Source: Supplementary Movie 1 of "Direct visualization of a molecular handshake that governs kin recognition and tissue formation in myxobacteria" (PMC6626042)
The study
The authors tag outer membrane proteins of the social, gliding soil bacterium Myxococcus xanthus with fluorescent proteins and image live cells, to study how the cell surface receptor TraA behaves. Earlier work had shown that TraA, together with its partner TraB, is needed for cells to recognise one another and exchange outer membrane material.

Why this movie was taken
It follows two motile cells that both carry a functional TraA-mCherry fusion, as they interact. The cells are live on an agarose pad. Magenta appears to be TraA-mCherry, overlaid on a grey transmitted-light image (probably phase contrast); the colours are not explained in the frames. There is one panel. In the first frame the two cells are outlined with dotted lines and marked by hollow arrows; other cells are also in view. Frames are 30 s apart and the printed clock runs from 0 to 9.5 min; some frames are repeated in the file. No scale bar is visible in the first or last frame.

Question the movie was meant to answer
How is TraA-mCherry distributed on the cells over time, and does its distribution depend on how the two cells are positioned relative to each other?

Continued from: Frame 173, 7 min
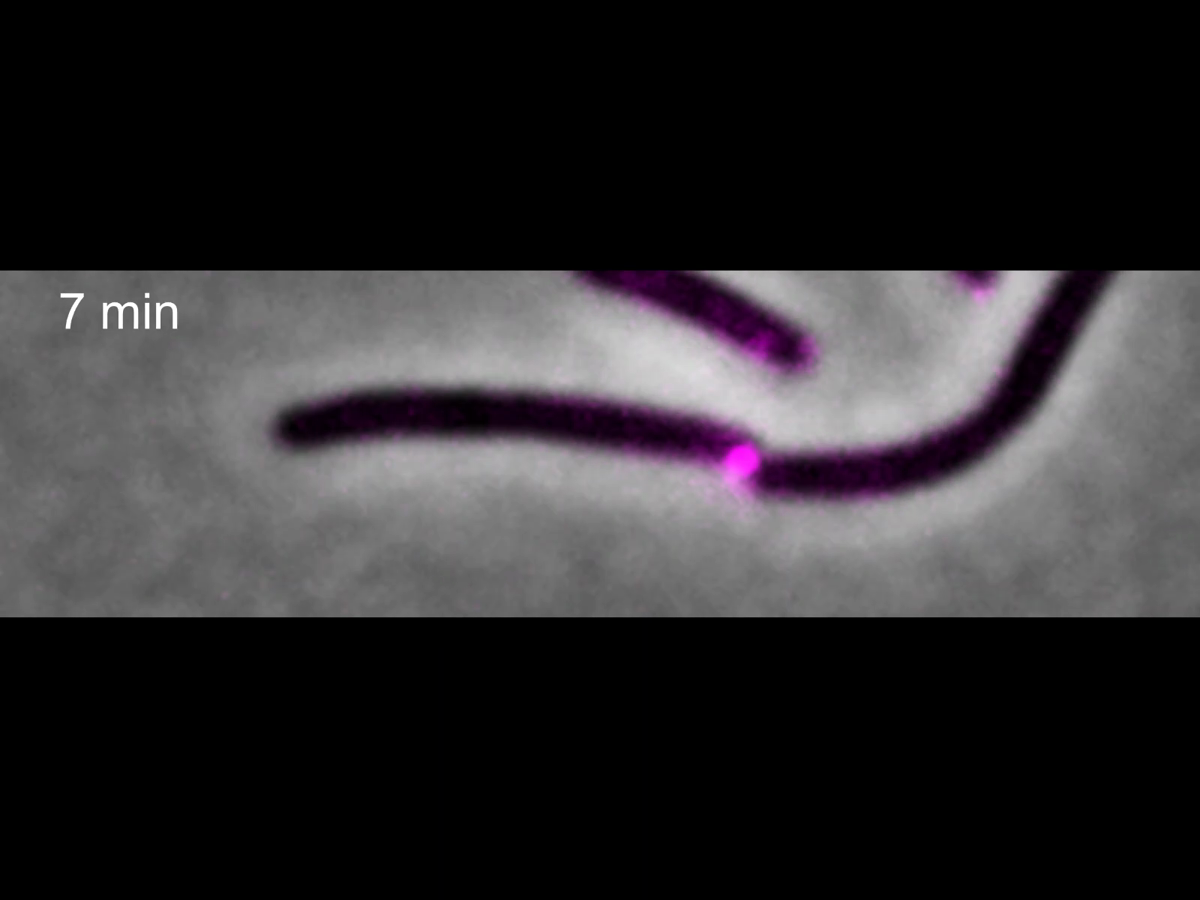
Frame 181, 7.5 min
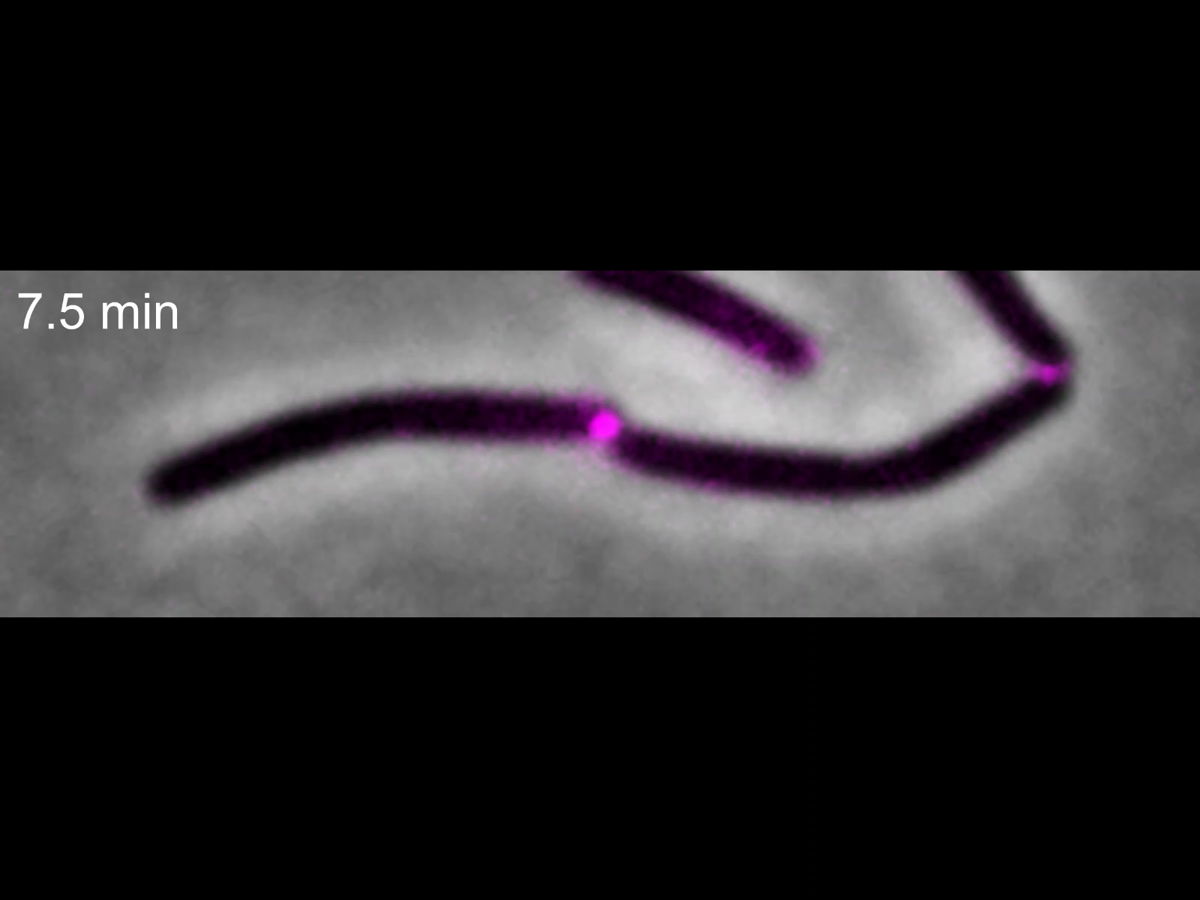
The pair stays coupled end to end for a second interval, and the partner meets another cell at its rear. Pursuer and partner both travel just over a quarter of a body length with the pursuer in front, so towing through TraA bonds remains plausible. However, the partner follows its curved path rather than being pulled straight, so it probably contributes its own gliding.

TraA-mCherry remains one intense spot between their poles, slightly tighter as the overlap shrinks almost to tip contact. The cluster therefore moves with the contact. The membrane beside it is now brighter than the cells were before contact, while the pursuer's far half is still dark, as expected if receptors are leaking outward from the shrinking junction.

The other cell, separated from the partner at 7 min, has glided to its trailing pole, and a modest TraA patch marks their meeting. Capture probably began within 30 s, although the newcomer's tip already carried some signal. The patch is much weaker than the old cluster, most simply because this contact is young and small; the partner's rear is only mildly depleted, so a shortage of free receptors is a weaker explanation.

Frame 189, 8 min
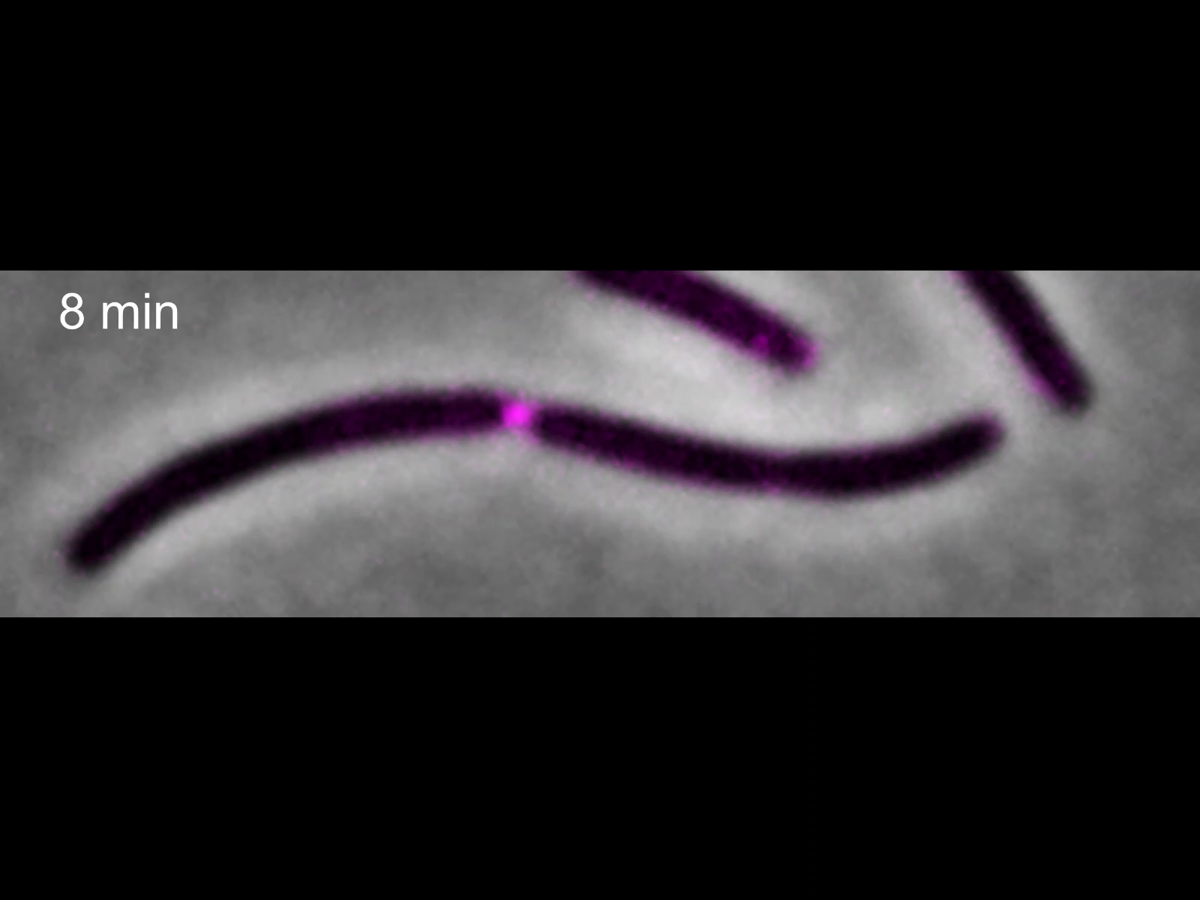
The old partnership holds while the new one breaks. Pursuer and partner travel together for a third interval, each by about a fifth of a body length, and now meet almost tip to tip. The intense TraA-mCherry cluster moves with them, so captured receptors are still held at the last point of contact. It is dimmer than at 7.5 min but no broader, which argues against a focus change, and the membrane beside it on both cells stays bright. Receptors are therefore probably draining from the cluster into the bodies before the cells separate.

At the partner's rear, the newcomer continues along its own axis as the partner glides away, opening a clear gap. The modest TraA patch there has gone, and neither separated pole keeps a bright spot. Receptors probably unbound and spread back through the membrane within 30 s, so clustering seems to depend on continued contact. The few bonds in that brief, small contact could not resist the separation, whereas the receptor-rich junction persists. However, matched gliding may also spare the old junction from strain.

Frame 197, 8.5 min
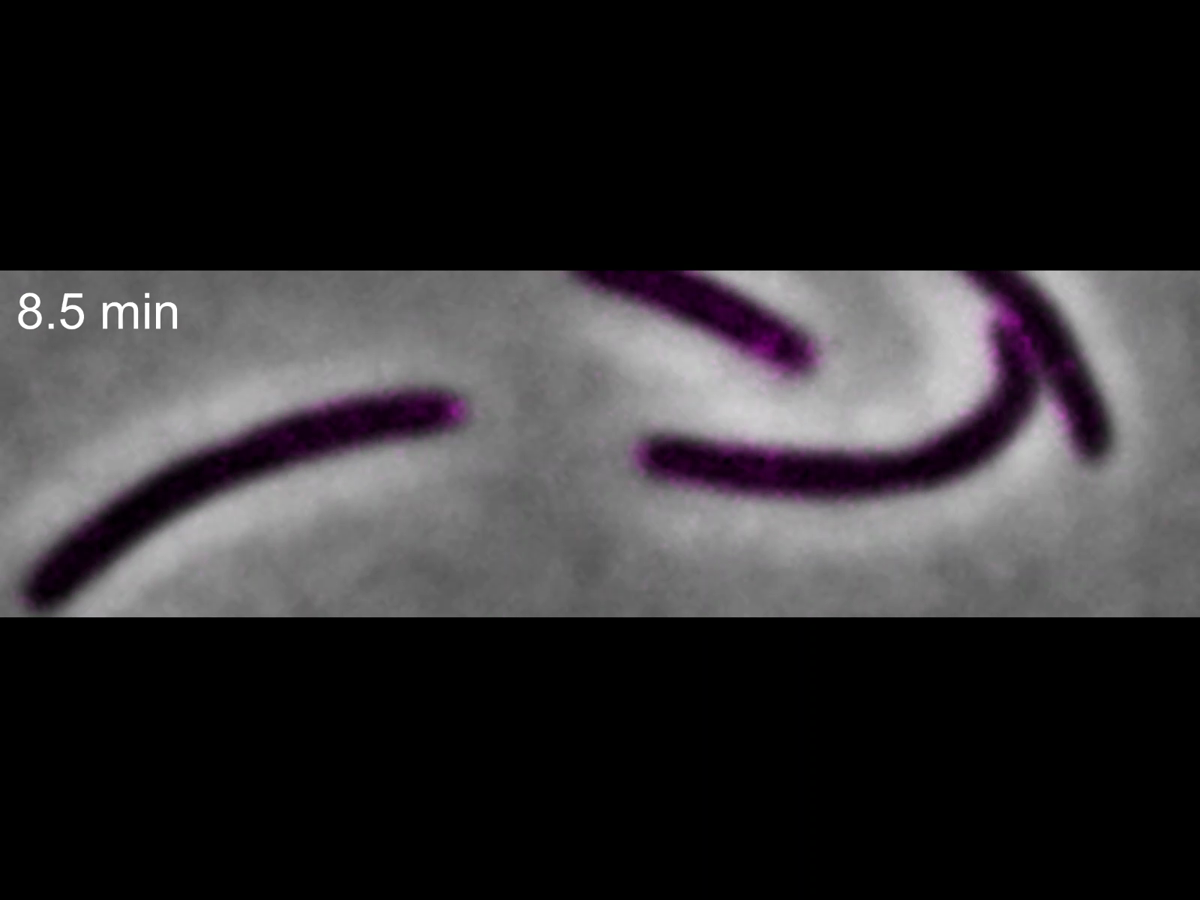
The end-to-end junction has broken, and its TraA-mCherry cluster has dissolved within 30 s. The pursuer glides on by roughly a tenth of a body length, while the partner moves the opposite way by nearly a quarter, its former rear pole leading. It has either reversed, or it was towed until now and has resumed its earlier direction. Only a small cap remains at the pursuer's separated pole and a fainter one at the partner's. The upper neighbour's signal persists, so bleaching is an unlikely cause. Receptors probably unbound and spread through the fluid membranes. Neither body brightens clearly, but the cluster had already shrunk by 8 min, and its remainder spread over two long cells would add little. The pursuer's half nearest the lost junction is still about twice as bright as its far half.

This tempers the contrast drawn at 8 min: even the receptor-rich contact gives way when the cells move apart, so matched gliding probably helped preserve it.

The partner's front bends along the newcomer's flank, and a modest, patchy TraA signal marks this overlap, strongest near the partner's tip. Receptors are probably being captured again, although similar flank signal beyond the contact, partly present at 8 min, makes that tentative.

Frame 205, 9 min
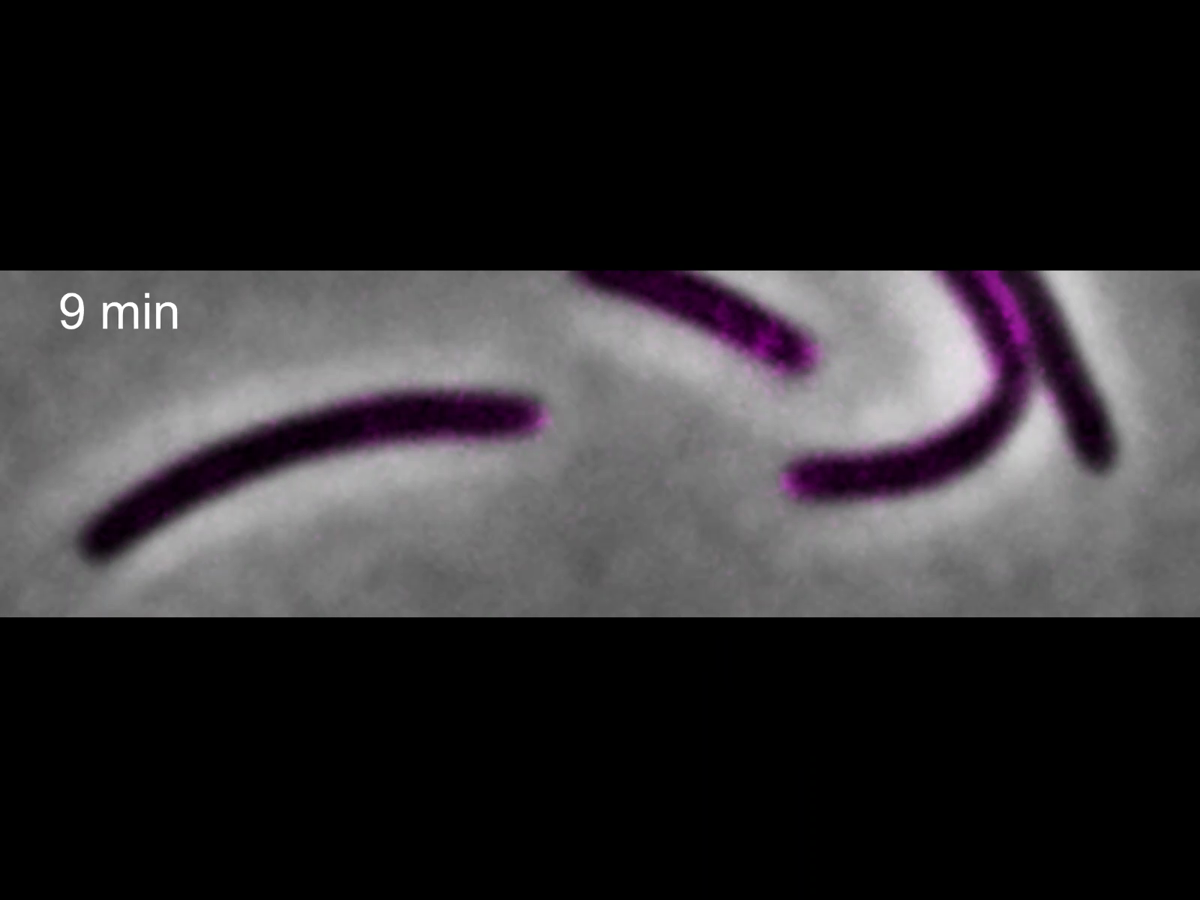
The partner is building a new TraA-rich junction with the newcomer. It glides nearly a third of a body length along the newcomer's almost stationary flank, so the overlap lengthens until its leading end leaves the field. The modest, patchy signal of 8.5 min is now a brighter, nearly continuous TraA-mCherry band, while the newcomer's exposed flank, which worried me earlier, is dimmer. That strengthens the case for capture at this contact. Receptors freed from the old cluster have probably become available to bind again, although the newcomer also supplies its own. The newcomer's visible body straightens and shifts aside, perhaps because the partner pushes against it.

The pursuer has reversed and follows by about a sixth of a body length, but the gap still widens. It did so without visible contact, so its earlier reversals need not have involved towing. Only weak caps remain at the two separated poles; the partner's is slightly brighter, but far below the lost cluster.

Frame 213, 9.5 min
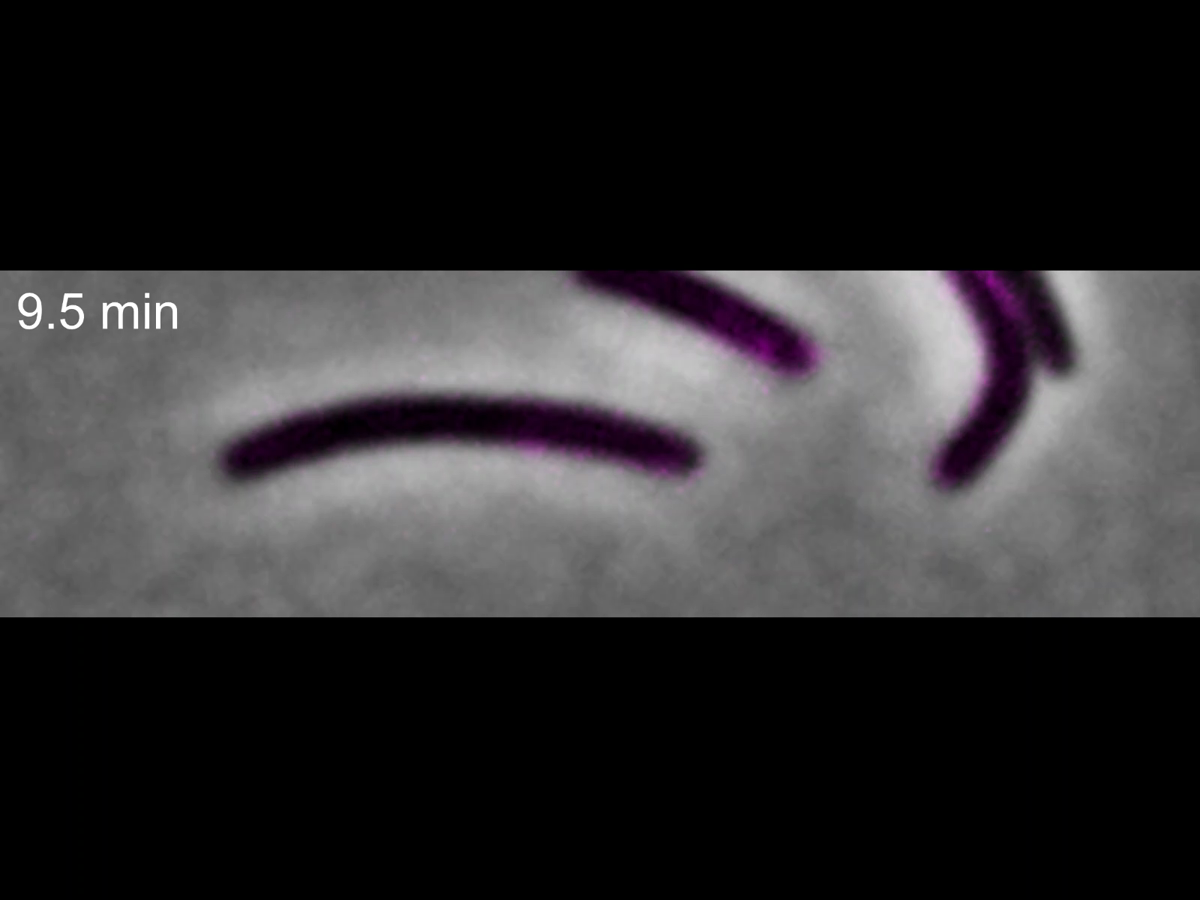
The pursuer is chasing its old partner again without touching it. Both glide about a third of a body length in the same direction, leaving a gap of roughly half a body length nearly unchanged. Matched motion therefore needs no physical coupling, which weakens my earlier reading of matched speeds as evidence for towing.

The newcomer's visible pole has withdrawn about a fifth of a body length in the partner's direction, perhaps by reversing or through drag. The visible TraA-mCherry band between them is weaker, but much of their junction lies outside the field, so receptors may have moved out of view rather than dispersed.

The separated poles have lost most of their caps; the pursuer keeps only weak flank patches, so no visible cluster outlasts the broken contact. Across the movie, the strongest TraA accumulations form, move and dissolve with contact, supporting mobile receptors reversibly captured across the junction. The upper neighbour's contact-free polar signal remains unexplained.

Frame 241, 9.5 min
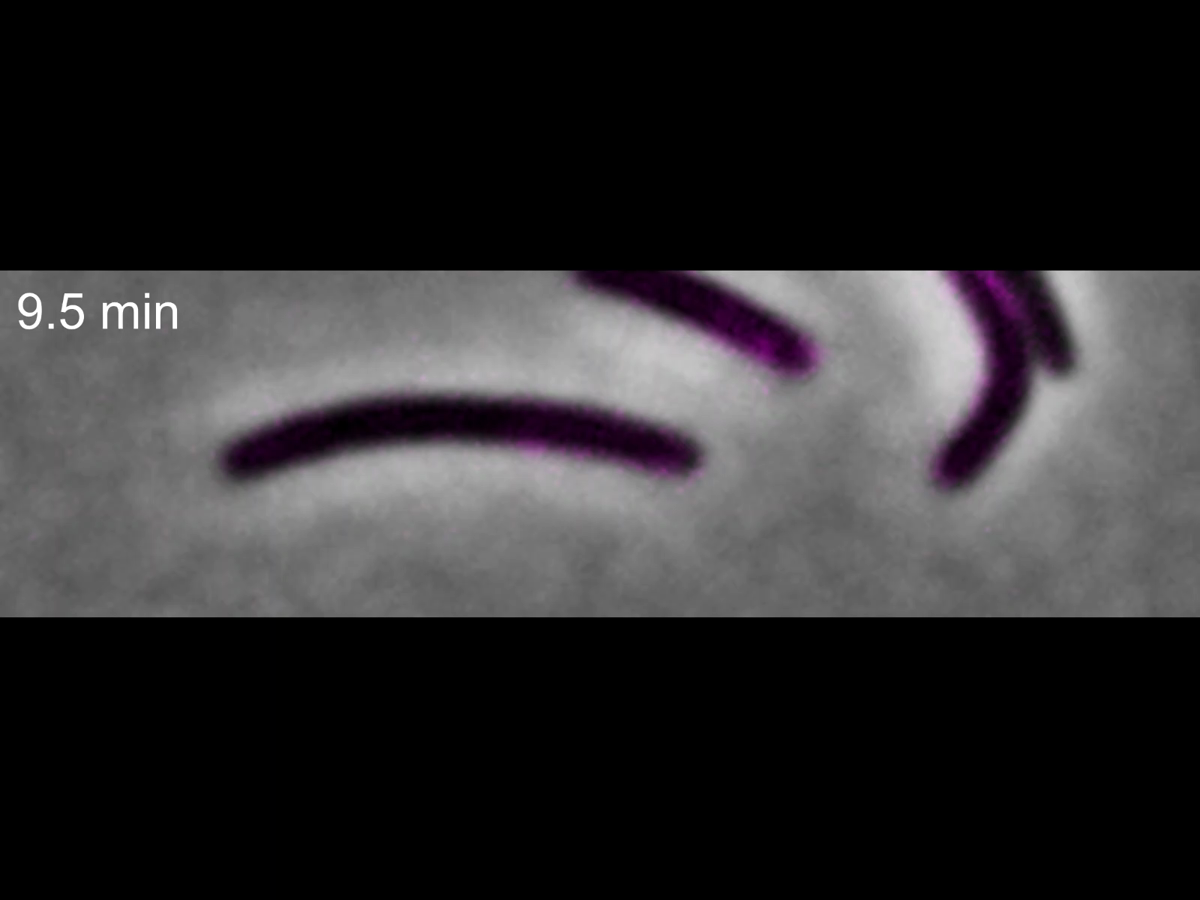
The cells have done nothing new: this is the same 9.5 min time point held on screen, so the pursuer, its old partner and the newcomer keep their positions, and TraA-mCherry its pattern. The stillness is therefore not a pause in gliding, and the unchanged signal says nothing about how long receptors stay bound.

The held view does show both contact states side by side. The pursuer, touching no cell in view, carries only dim, slightly patchy TraA-mCherry, whereas the partner has a brighter line where its flank meets the newcomer. This fits receptors captured across a junction, although two adjoining membranes also add their signals there. The upper neighbour remains brighter near its visible pole without contact in view, but its other end lies outside the field. With both cells making functional TraA, the movie alone cannot show that TraA-TraA binding causes the clustering; that would need partners with absent or incompatible TraA.

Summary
*Myxococcus xanthus* glides, reverses and repeatedly meets neighbours, while TraA in its outer membrane allows partners to recognise one another. TraA-mCherry was weak and dispersed on both cells while they were apart (0-1.5 min). It began gathering as their poles overlapped at 2 min, and by 2.5-3 min it lined most of a lengthening side-by-side junction. As the cells slid apart (3.5-4 min), the band shortened and brightened while the exposed flanks fell to roughly a third of their earlier signal or, in places, less. The pair then moved together (4.5-5 min) and slipped further. From 5.5 min the bodies began to refill, first beside the junction, while the receptor condensed into a compact cluster by 6.5 min. That cluster travelled with the end-to-end contact but shrank until 8 min. Separation at 8.5 min dissolved the rest within 30 s, and the partner then built a weaker band along a newcomer (8.5-9.5 min). Mobile receptors are probably captured by TraA across the junction, dragged with its edges, and freed as contact shrinks and ends. Earlier work links this recognition to outer membrane exchange, which was not visible here.

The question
The movie answers this clearly for distribution, but only partly for mechanism. TraA-mCherry is dispersed on separated cells (0 min) and gathers where they touch. Its pattern follows their relative position: a long band in side-by-side contact (2.5-3 min), a shorter, brighter band as overlap shrinks (3.5-6 min), a spot at end-to-end contact (7.5 min), and no bright cluster on the pursuer after separation (8.5-9.5 min). Adjoining membranes add signal but would not darken exposed flanks. The upper neighbour's spot near its pole, present without visible contact for most of the movie, is an exception, and display saturation from 4 min limits quantification. With TraA on both cells, the movie cannot show that TraA-TraA binding is required; other work reports that TraA foci do not form against a cell lacking TraA (PMC12045341).

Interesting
1. The junction draws down each cell's free receptor, then gives it back. Flanks darkened as the band brightened (3.5-5 min), but recovered from 5.5 min, brightest beside the cluster, while the cells still touched. A small contact may hold only a limited number of receptors. I am fairly confident of depletion and recovery, less of a capacity limit. A limited pool could also make partners compete, but the modest second contact at 7.5 min is weak evidence, because the partner had largely refilled. Measure unsaturated flank and junction intensity against contact area, in cells with one or two partners and at different TraA levels.

2. The cluster shrank with the contact, and its remainder dissolved within 30 s of separation. Individually weak bonds could hold collectively yet leave receptors reusable. I am confident of the dispersal, but not of the bond kinetics or of intact recycling. Use subsecond imaging, single-molecule tracking, and photobleaching of junctions.

3. The pair moved together at 4.5-5 and 7-8 min, suggesting that TraA adhesion transmits force. My confidence is low, because the cells also reversed, and matched motion without contact occurred at 9.5 min. Sustained TraAB contacts suppress reversals when the proteins are overexpressed (PMC8651087), so adhesion could also act on the reversal system rather than by pulling. Pair a motile cell with a gliding-deficient one, with and without TraA, and track polarity markers to separate towing from reversal.

